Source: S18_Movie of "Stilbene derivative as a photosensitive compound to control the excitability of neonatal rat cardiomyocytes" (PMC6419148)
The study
The authors grow confluent layers of ventricular heart muscle cells from 1–2-day-old Wistar rats and test how the stilbene derivative c-TAB, which has trans and cis forms, affects their electrical activity, using optical mapping and patch clamp.

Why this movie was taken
It belongs to a set (S12–S18) in which layers were mapped with trans-c-TAB at 5–30 µM, at room temperature (given as 20 or 23°C) and 37°C. The file has no caption or label, so its dose and temperature are not known; it may be the last of the dose series. Cells are loaded with the calcium dye Fluo-4 (shown in grey, brighter when calcium rises), excited with blue light and viewed through a low-magnification macro microscope. Single panel. The methods state 50 frames per second, but the timing of this file is unconfirmed; about half of its 1000 frames are repeats. No clock or scale bar. Some experiments used pacing by an electrode; whether this one did is not stated.

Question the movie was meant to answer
Does calcium activity travel across the cell layer under this condition, and if so, from where, in what direction and how fast?

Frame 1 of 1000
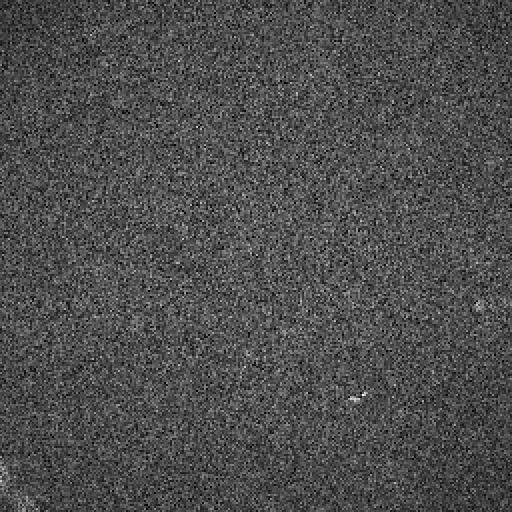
Neonatal rat ventricular myocytes form a confluent, electrically coupled sheet here. In such layers, an action potential opens sodium channels and then L-type calcium channels; the calcium that enters triggers further release from the sarcoplasmic reticulum through ryanodine receptors, and the cell contracts. Current passing through gap junctions brings the neighbouring cells to threshold, so excitation travels as a wave, with the calcium rise following just behind it. SERCA pumps and sodium-calcium exchange then return calcium to its resting level. Fluo-4 reports this cycle as a bright band with a slower fading tail, so it shows voltage only indirectly.

The experiment asks whether trans-c-TAB, at a dose not known for this file, leaves enough excitability for a wave to start and spread. If the compound reduces inward currents, as the related azobenzene azoTAB does, waves should slow, become less frequent or fail.

At this moment the layer appears to be at rest: Fluo-4 signal is low and nearly even across the sheet, with no activation front above the noise. The slightly brighter patch at one edge could be denser or calcium-loaded cells. One frame cannot distinguish a normal diastolic pause from block by the drug, nor exclude a uniform, low-contrast calcium rise.

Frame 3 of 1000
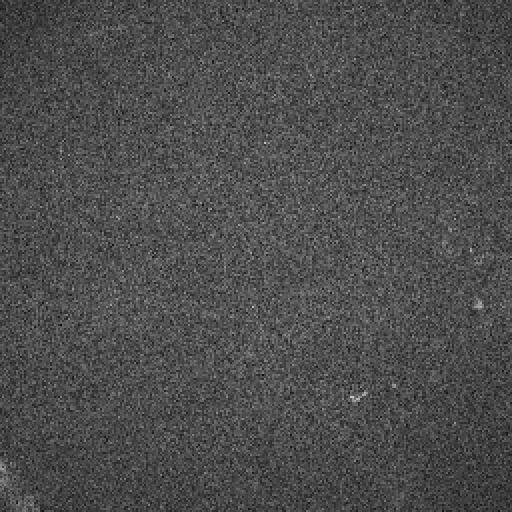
A few myocytes near one margin may already hold raised calcium: a weak cluster of Fluo-4 specks a short way in from the edge now stands above anything in the rest of the sheet. Most of the layer stays low and even, and no front crosses it. The isolated bright spots and the brighter patch at the edge stay in place, as expected for dye-loaded debris or damaged cells rather than for cells taking part in a wave.

The image grain also drops sharply here, so it is not clear whether these cells have just fired or were already active and have only become visible. Local calcium release, the tail of an earlier beat and a weak arriving front are all possible.

If the stated frame rate applies, about 40 ms have passed at most. Calcium transients in neonatal rat myocytes typically last hundreds of milliseconds, so the quiet in the rest of the layer fits a pause between beats as well as cells silenced by c-TAB.

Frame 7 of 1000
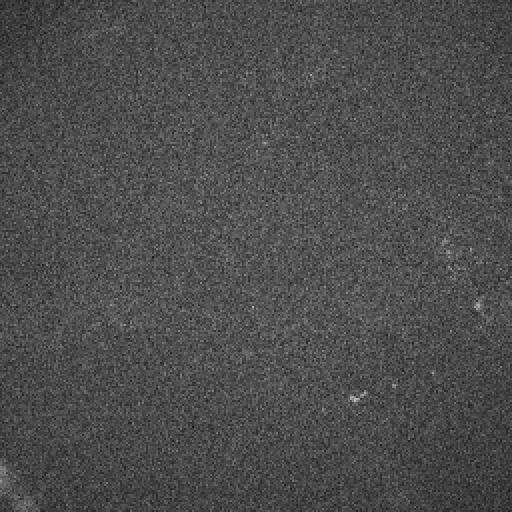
A small group of myocytes near one margin is raising its calcium while the rest of the sheet stays quiet. Its Fluo-4 specks strengthen more than the falling grain can explain, and neighbouring cells join, so this is probably activity rather than clearer detection of static spots. A second, much fainter cluster lies deeper in the sheet, toward a different margin; it could be the end of another local beat.

The growing edge of the first group points toward the fixed bright spot, as a weak front recruiting its neighbours would, but independent store release in adjacent cells could look the same over so short a time.

If 50 frames per second applies, about 80 ms have passed at most. Only a few cells are involved, so the layer is not wholly silenced, yet no sheet-wide wave has started. Whether c-TAB, poor coupling or an ordinary pause keeps the other cells at rest cannot be told yet.

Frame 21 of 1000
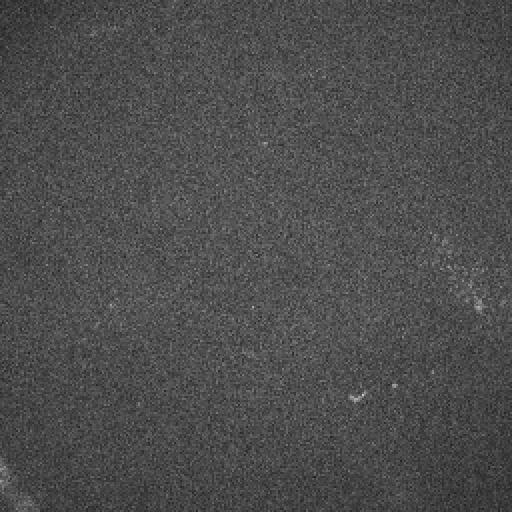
Myocytes near the margin are passing calcium activity along. The small speckled group extends cell by cell into a band that reaches the fixed bright spot, and the brightest cells shift about 8% of the field toward it in 0.28 s at 50 frames per second. Ordered recruitment of adjacent cells favours weak conduction through gap junctions over independent store release, though a chain of local releases is not excluded.

The fainter cluster deeper in the sheet fades at the same time, as at the end of a local transient. The rest of the layer stays at its resting level.

The band's leading edge covers about 0.17 of the field per second. Related neonatal rat layers with few non-conducting cells conduct at about 10–14 cm/s (PMC6438583), so a normal wave should have moved well beyond this strip unless the field is unusually large. Slow spread in a few cells suggests low excitability or weak coupling; whether c-TAB is responsible cannot be told from this.

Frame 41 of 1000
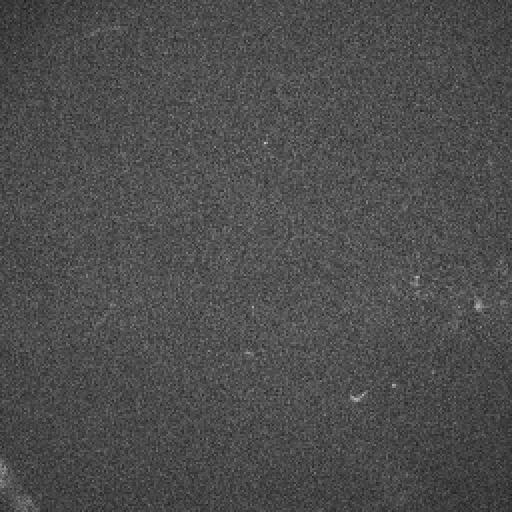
The active front near the margin reaches the fixed bright spot and divides. One arm lights cells deeper in the sheet, ending in a compact cluster; another lights cells just past the spot, with a brief flicker between the spot and the edge. The cells that fired first dim as these brighten, so different cells carry the activity in turn.

The split could arise where damaged or non-conducting material around the spot interrupts the sheet, leaving separate paths through gap junctions. The front does not curl back around the spot, so anchored re-entry has no support here. Its patchy, thin form is expected if excitability or coupling is marginal and only some cells reach threshold. Spontaneous store release in calcium-overloaded cells explains the ordered spread less well.

At 50 frames per second, about 400 ms pass while activity shifts by about a tenth of the field, probably far slower than normal conduction. c-TAB may contribute, but no untreated state is shown.

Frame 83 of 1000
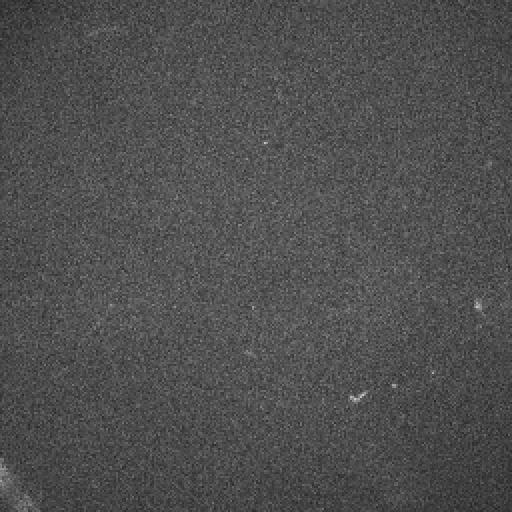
The active myocytes near the margin finish their calcium transient and return to rest, and no wave leaves the site. The arm just past the bright spot ends first. The interior cluster recruits a few more cells, stops gaining ground, then fades in place and is gone before the end of the interval. The neighbouring bright spot stays lit, as expected for a damaged or dye-retaining cell.

At 50 frames per second, most of the fading takes about 400 ms, and the patches stay above half their peak for roughly 0.6–0.8 s. That suits SERCA and sodium-calcium exchange clearing an ordinary transient, and argues against lasting calcium overload in these cells.

The front probably died out because the few firing cells supplied too little current to bring the resting cells ahead to threshold. c-TAB could cause this by reducing excitability, but poor local coupling could too. Further inward, any front is too dim to separate from the noise, so weak onward spread remains possible.

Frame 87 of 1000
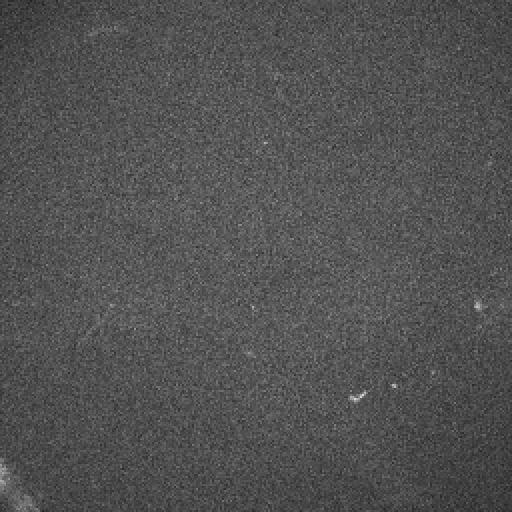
The myocyte layer shows no travelling calcium front, and the cells that fired near the margin do not fire again. The whole sheet does brighten, by about 3–4%, but this is probably not a calcium wave: every region starts to rise together, with no direction, and the fixed bright patch at the edge rises at least as much as the cells. A change in lamp output or stray light explains that better than excitation passing from cell to cell, which would reach different places at different times.

The faint specks around the bright spot are barely above the flicker between frames. If they grow and shift, cells there are firing again; if they vanish, they were noise.

At 50 frames per second, about 80 ms have passed, too little to distinguish a pause between beats from suppression by c-TAB. The pause does fit cells recovering after their transient, when sodium channels and the sarcoplasmic reticulum calcium store regain their readiness to fire.

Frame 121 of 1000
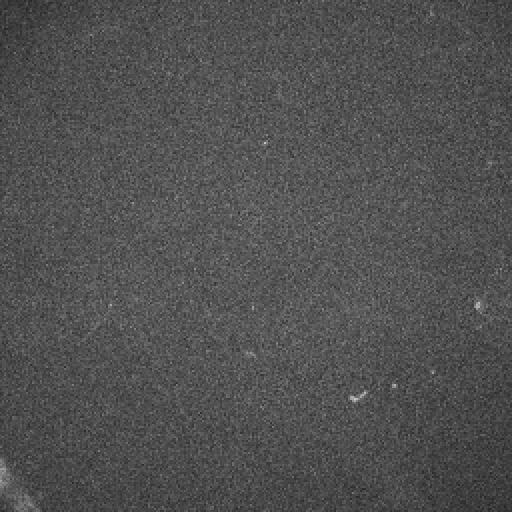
A few myocytes have probably begun to fire at the field corner between the first site's margin and the arc's margin. Weak Fluo-4 specks appear there about 0.4 s before the end of the interval, at 50 frames per second, and the activity then shifts along the edge toward the arc by about a tenth of the field. A weak front entering from outside could do this, although local store release in neighbouring cells remains possible. The interior stays at rest, and the cells beside the bright spot do not fire again.

The sheet-wide brightening peaks at roughly 8–9% above its earlier level almost at once and then declines slowly. The local calcium transients ended within a second, and the fixed edge patch follows the same course, so this decline probably reflects illumination rather than SERCA and sodium-calcium exchange clearing calcium.

The first site has now been quiet longer than a typical refractory period at 37°C, though cooling would lengthen it. Its silence probably reflects the lack of a new stimulus or a failure to reach threshold, which c-TAB could cause but does not have to.

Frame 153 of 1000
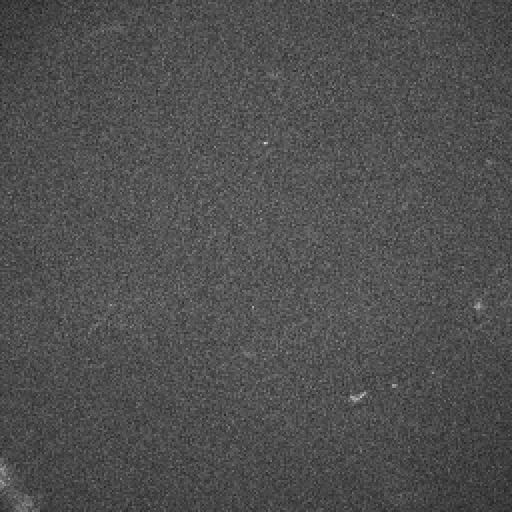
The small group of myocytes at the field corner completes a brief calcium episode and returns to rest without entering the sheet. Its specks strengthen, creep a little further along the edge toward the arc, then weaken almost to nothing by the end of the interval. They gain almost no ground inward, so current from these few cells was probably too weak to bring the cells ahead to threshold.

The rest of the layer stays low and even, and the cells that fired beside the bright spot do not fire again. The arc and the diagonal streak stay in place and are probably static features. The sheet-wide brightening continues to decline evenly, which fits changing light rather than a beat.

At 50 frames per second, the first site has now been quiet for about 1.4 s. Sodium channels and sarcoplasmic reticulum release would normally have recovered by then at 37°C, and probably at room temperature too unless c-TAB delays recovery. Since the corner cells fired in this time, the layer is not silenced as a whole; excitation is simply not reaching most of it.

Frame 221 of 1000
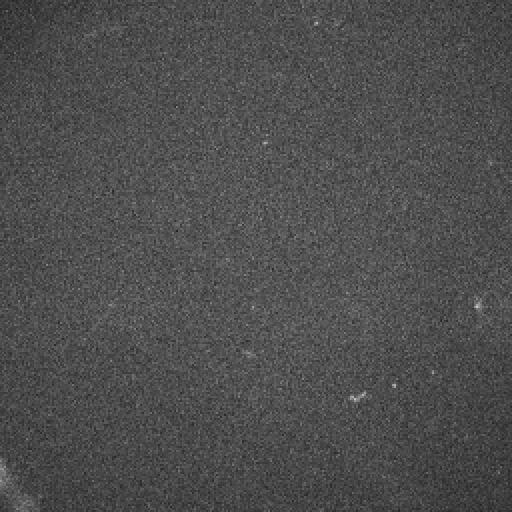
A few myocytes at a second site are starting to raise their calcium. Specks of Fluo-4 signal appear right at the edge along the arc's margin, well away from the bright spot, then strengthen and move slightly into the sheet over about 0.4 s at 50 frames per second. The rest of the layer stays at its resting level, and the first site remains silent.

The group lies roughly a fifth of the field further along the same margin from where the corner activity faded about 0.7 s earlier. A front creeping along or just outside the visible edge could link the two, but no cells are seen firing between them, so separate arrivals are equally possible. Spontaneous store release in a few cells could also begin this way; continued recruitment of neighbours would favour a front. c-TAB has not silenced the layer completely, but activity is reaching very few cells.

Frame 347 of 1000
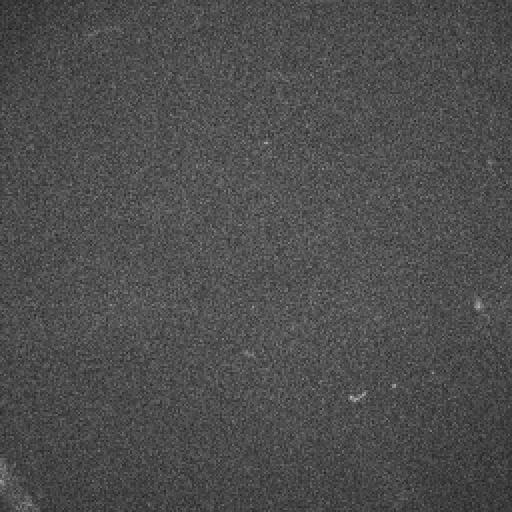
The second group of myocytes carries calcium activity a short way inward, then returns to rest without launching a wave. The specks at the edge become a compact cluster that moves about 12% of the field deeper in roughly 1.1 s at 50 frames per second. Meanwhile smaller groups light in turn along the same margin, each closer to the arc than the last. Ordered spread in two directions favours a sparse conducted front over independent store release, and makes drifting debris unlikely.

A tiny group also fires briefly along the first site's margin, beyond the bright spot; the first site itself has not clearly fired again. Near the end, the corner cells between the two margins begin a new weak rise, about 4.5 s after their previous one. One repeat could be chance, but a regular source or a wave returning from outside the field would behave this way.

Patchy, slow, short-lived activity at separate sites suggests that low excitability or weak coupling is widespread rather than a local defect. c-TAB could cause this, but so could a poor culture.

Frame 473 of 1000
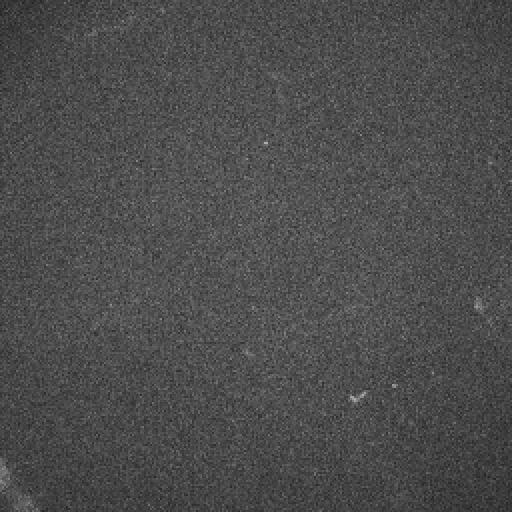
A further group of myocytes becomes active around the faint arc, after the weak beat at the corner has died away within the first half second. At 50 frames per second, a quiet second follows; then specks of Fluo-4 signal appear at the edge by one end of the arc and almost at once near its other end. The two groups join across the arc, the cells over it dim, and activity ends in a cluster beyond the first end, along the edge toward the second site. My reading of the arc as purely static was incomplete: responding cells lie around fixed bright material.

The signal is weak but well above the noise. Most of the shift spans about 15% of the field in 0.8 s, again patchy and slow. Two starting points, with later spread between and beyond them, fit a front arriving from outside at more than one place; independent store release explains the ordered spread less well.

The rest of the layer, including the first and second sites, shows no clear beat. Marginal excitability under c-TAB would fit cells that can fire but rarely recruit their neighbours.

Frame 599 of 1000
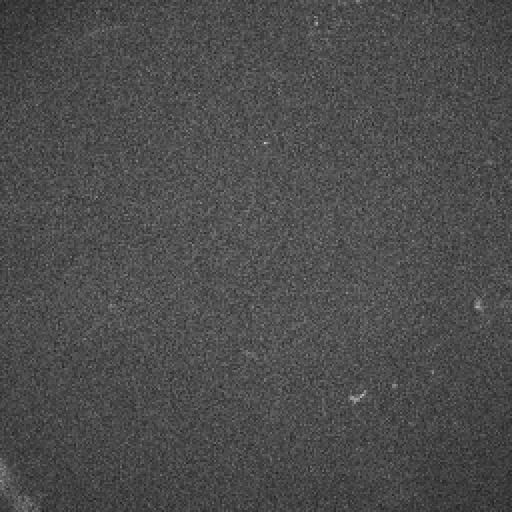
The myocytes by the arc pass their activity about a tenth of the field into the sheet over roughly 0.8 s at 50 frames per second, then fail and return to rest. Shortly afterwards the corner cells fire again, about 4.4 s after their previous beat, and the second site fires about 0.3 s later. The corner group shifts along the edge toward the second site, while the second site's group shifts inward and slightly toward the corner, so the two are converging as the interval ends.

The corner's three similar intervals of rest and firing suggest a regular drive, such as a pacemaker, an electrode or a circulating wave outside the field. The second site lies about a third of the field away and fires too soon to have been triggered by the slow corner group within view, so one wave reaching the edge at two places is more likely. Independent store release would not be expected to keep this rhythm.

The interior and the first site stay at rest. Marginal excitability under c-TAB would explain why each arrival recruits so few cells, but weak coupling remains possible.

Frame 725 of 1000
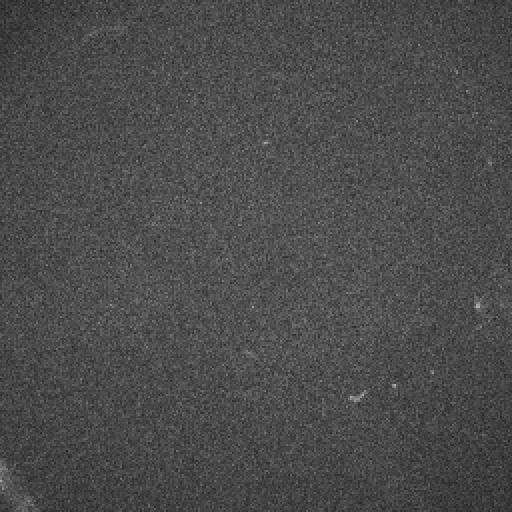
Myocytes from the second site and the corner merge into one group that carries calcium activity inward from the margin, in the broadest spread so far. The joined cluster moves about a fifth of the field deeper in roughly 1.5 s at 50 frames per second, while the cells behind it return to rest. It then divides: a deeper branch fades in place, and a second branch moves sideways toward the margin that holds the first site, thinning as it goes.

Ordered recruitment and branching favour a patchy conducted front over independent store release. Where two weak groups meet, their currents add, which may be why this run travels further than earlier ones. Branching would follow if excitation runs along strands of better-coupled cells, as in neonatal rat layers with many non-conducting cells (PMC6438583).

Because activity has appeared at successive places around the sheet, a very slow circulating wave is possible, but its path between sites is unseen. New firing beside the first bright spot would fit it; silence there would favour another failed front. Low excitability under c-TAB or weak coupling could explain such slow, incomplete recruitment.

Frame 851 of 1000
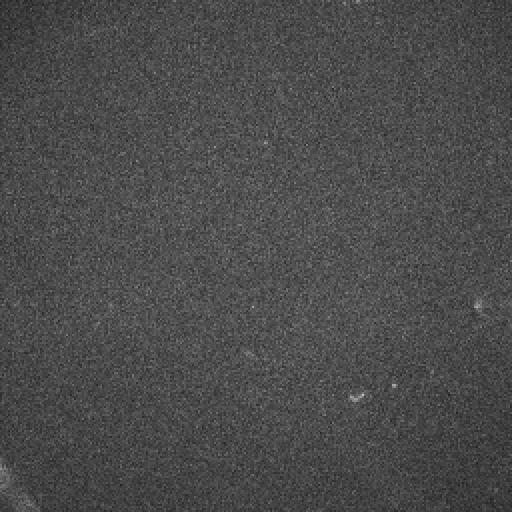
The inward run fails: its last weak branch moves toward the first site's margin and dies within about 0.6 s at 50 frames per second. The cells beside the first bright spot do not fire, so this looks like another failed front rather than a slow circulating wave within view, though recruitment too dim to detect cannot be excluded.

About 1 s into the interval the corner cells fire for the fourth time, again about 4.4 s after their previous beat, then fade without moving far inward. This regular return strengthens the case for a steady source or a repeating wave outside the field, and argues against random store release at the corner.

At the end, the second site begins a third episode, about 5.4 s after its second. Almost together, a few cells light on the first site's margin and near the field corner beyond it. Such near-simultaneous arrivals along two edges suggest a broad wave reaching the field from outside. Recruitment inward from all three would support that. Marginal excitability under c-TAB remains plausible, without a control in this movie to test it.

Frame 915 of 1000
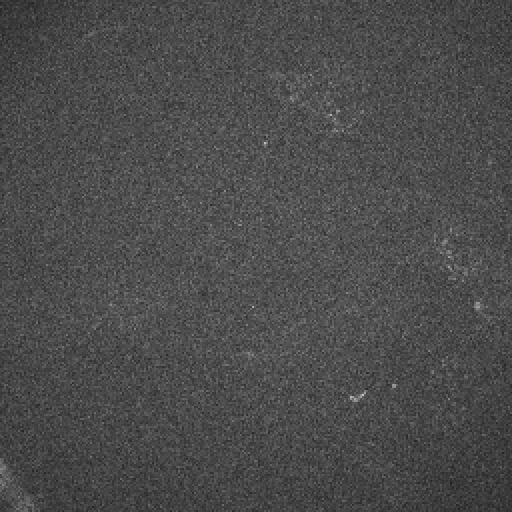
Three sparse groups of myocytes now pass calcium activity inward almost together, which favours weak, patchy conduction over isolated store release. At the second site, successive cells light further in, and the patch advances about a fifth of the field in 1.3 s at 50 frames per second, then spreads sideways as cells behind it rest. It repeats the previous inward run at about the same pace.

Over the same time, activity on the first site's margin moves inward and along toward the bright spot, ending in a clear cluster beside it. A third, weaker group enters from the field corner beyond the spot and moves inward and toward the same cluster, so these two are drawing together.

Quiet cells separate the groups, and they began within about 0.3 s of each other, so none probably triggered the others within view. A broad wave arriving from outside and breaking into islands fits better; whether that wave is paced, spontaneous or circulating is not shown. Low excitability under c-TAB or poor coupling could leave most cells below threshold, or their response undetectable.

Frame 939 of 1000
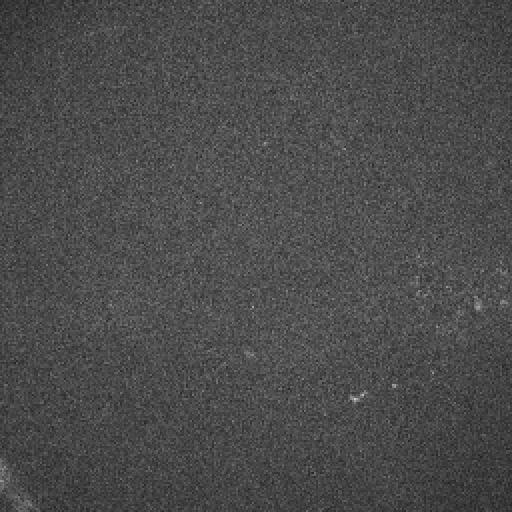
The myocytes beside the first bright spot now pass activation on. Successive cells fire from the cluster down to the spot, then on both sides of it and just beyond, while the first cells to fire return toward rest. Fluo-4 signal ends in a broader, sparser band reaching from the sheet interior to the margin. Its leading edge gains about a tenth of the field in 0.5 s at 50 frames per second, probably still far slower than healthy conduction.

This ordered recruitment strengthens the case for a patchy conducted front over independent store release. Activity goes past the spot on both sides rather than turning around it, so anchored re-entry gains no support.

The third group closes on this band and dims just as the band reaches it. The band did not trigger it, but the two fronts probably meet here, and cells that have just fired would be refractory and block further spread that way.

Meanwhile, the inward run at the second site fades to roughly a third of its strength. Marginal excitability under c-TAB or weak coupling still fits the slow, thin spread.

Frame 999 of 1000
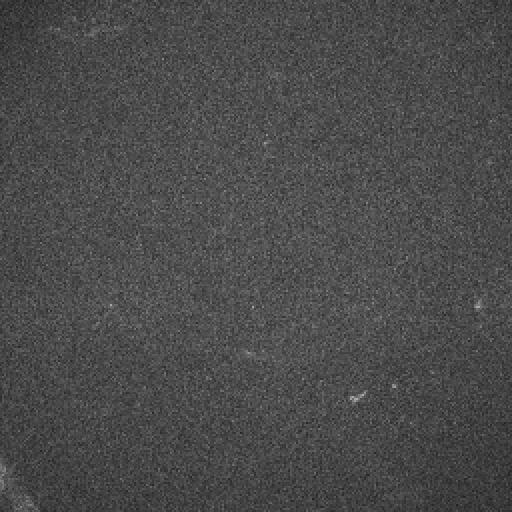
The band of firing myocytes beside the first bright spot spreads slightly further, by about 5% of the field, for roughly 0.2–0.3 s at 50 frames per second, then stops and returns to rest. Cells nearest the margin dim first, those on the interior side later, in the order they were recruited, as SERCA and sodium-calcium exchange clear calcium. Toward the third group, the band ends where those cells had just fired, so refractory tissue may have stopped it; on the interior side it meets resting cells, so too little current is more likely.

As that site falls silent, cells by the arc fire again, about 11 s after their first episode and from the same two starting points: at the edge by one end, then near the other. The corner cells also reappear on their 4.4 s rhythm. No activity visibly links these places, which fits repeated arrival from outside better than local store release.

Overall, the layer is not silent, but it shows only slow, patchy, failing conduction and no sheet-wide wave. Marginal excitability under c-TAB could explain this; with dose and temperature unknown, poor coupling, cooling or undetected dim activity remain alternatives.

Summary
Cultured neonatal ventricular myocytes share excitation through gap junctions. Each action potential triggers calcium entry and store release, and Fluo-4 reports this as a brief brightening. Here most of the sheet stayed at rest, while sparse groups near the margins fired in turn. Times assume 50 frames per second.

Cells beside a fixed bright spot were active almost from the start, passed activity toward the spot and recovered by about 1.5 s. A second site on another margin fired from about 3.9, 11.3 and 16.7 s and carried activity inward each time. The arc fired near 8.5 s, ran inward and failed, and fired again near 19.5 s. Cells at the corner between the margins fired weakly about every 4.4 s. Near 17 s three groups moved inward almost together; the first site fired again, met the third group and failed by 19.5 s. No front crossed the sheet. An even brightening of about 8% near 1.7 s rose everywhere at once and was probably a change in light, not a beat.

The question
The movie answers this partly. Calcium activity travels locally but not visibly across the layer. Frames 3–73 show the first local episode, frames 565–745 and 835–957 the clearest inward runs, and frames 863–971 spread past the bright spot and its failure. Activity enters from the arc's margin, the first site's margin and their corners and moves inward, so its origin probably lies outside the field. Inward runs cover about 0.15 of the field per second; without a scale bar or confirmed timing, true speed cannot be given.

Fixed marks show that recordings S12, S16 and S17 view the same layer, with this view shifted. In S12, waves span most of the field every 1.1 s at about 0.6 of the field per second; in S16 and S17 activity is patchy and recurs every 4.1 and 4.6 s. S16 also shows activity in about half of the area shared with this view, including tissue that is silent here. The silent interior is therefore not permanently disconnected, which favours a reversible loss of excitability, from c-TAB or cooling, over poor culture alone. The files carry no dose, temperature or order, so the cause is not proven.

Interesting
1. The corner keeps a rhythm of about 4.4 s while deeper sites respond only at some beats. A steady source, electrode or circulating wave outside the field may drive the edge, with most beats failing before they enter. Confidence is high for the rhythm and low for its source. Mapping the whole dish for several minutes, with voltage dye and a record of any pacing, would test it.

2. Visible activity forms islands that merge and branch, separated by quiet cells. Excitation may run along strands of excitable or better-coupled cells; in other neonatal rat layers, branching networks keep conduction going with up to about 75% non-conducting cells (PMC6438583). The cells between may instead fire too dimly to detect. Confidence is moderate for patchiness and low for cause. Higher-magnification voltage and calcium imaging, then connexin-43 staining, could separate these, with drug washout testing c-TAB's role.

3. Firing patches lost their calcium signal over roughly 0.4 s even though spread was slow and failed. Failure may therefore lie in excitation or coupling rather than calcium clearance. The related azoTAB suppresses sodium and calcium currents and increases net potassium current (PMC4807758), which would act this way. Confidence is low to moderate, as the signal is weak. Single-cell calcium decay, ionic currents and junctional conductance could be measured with and without c-TAB at matched temperature.

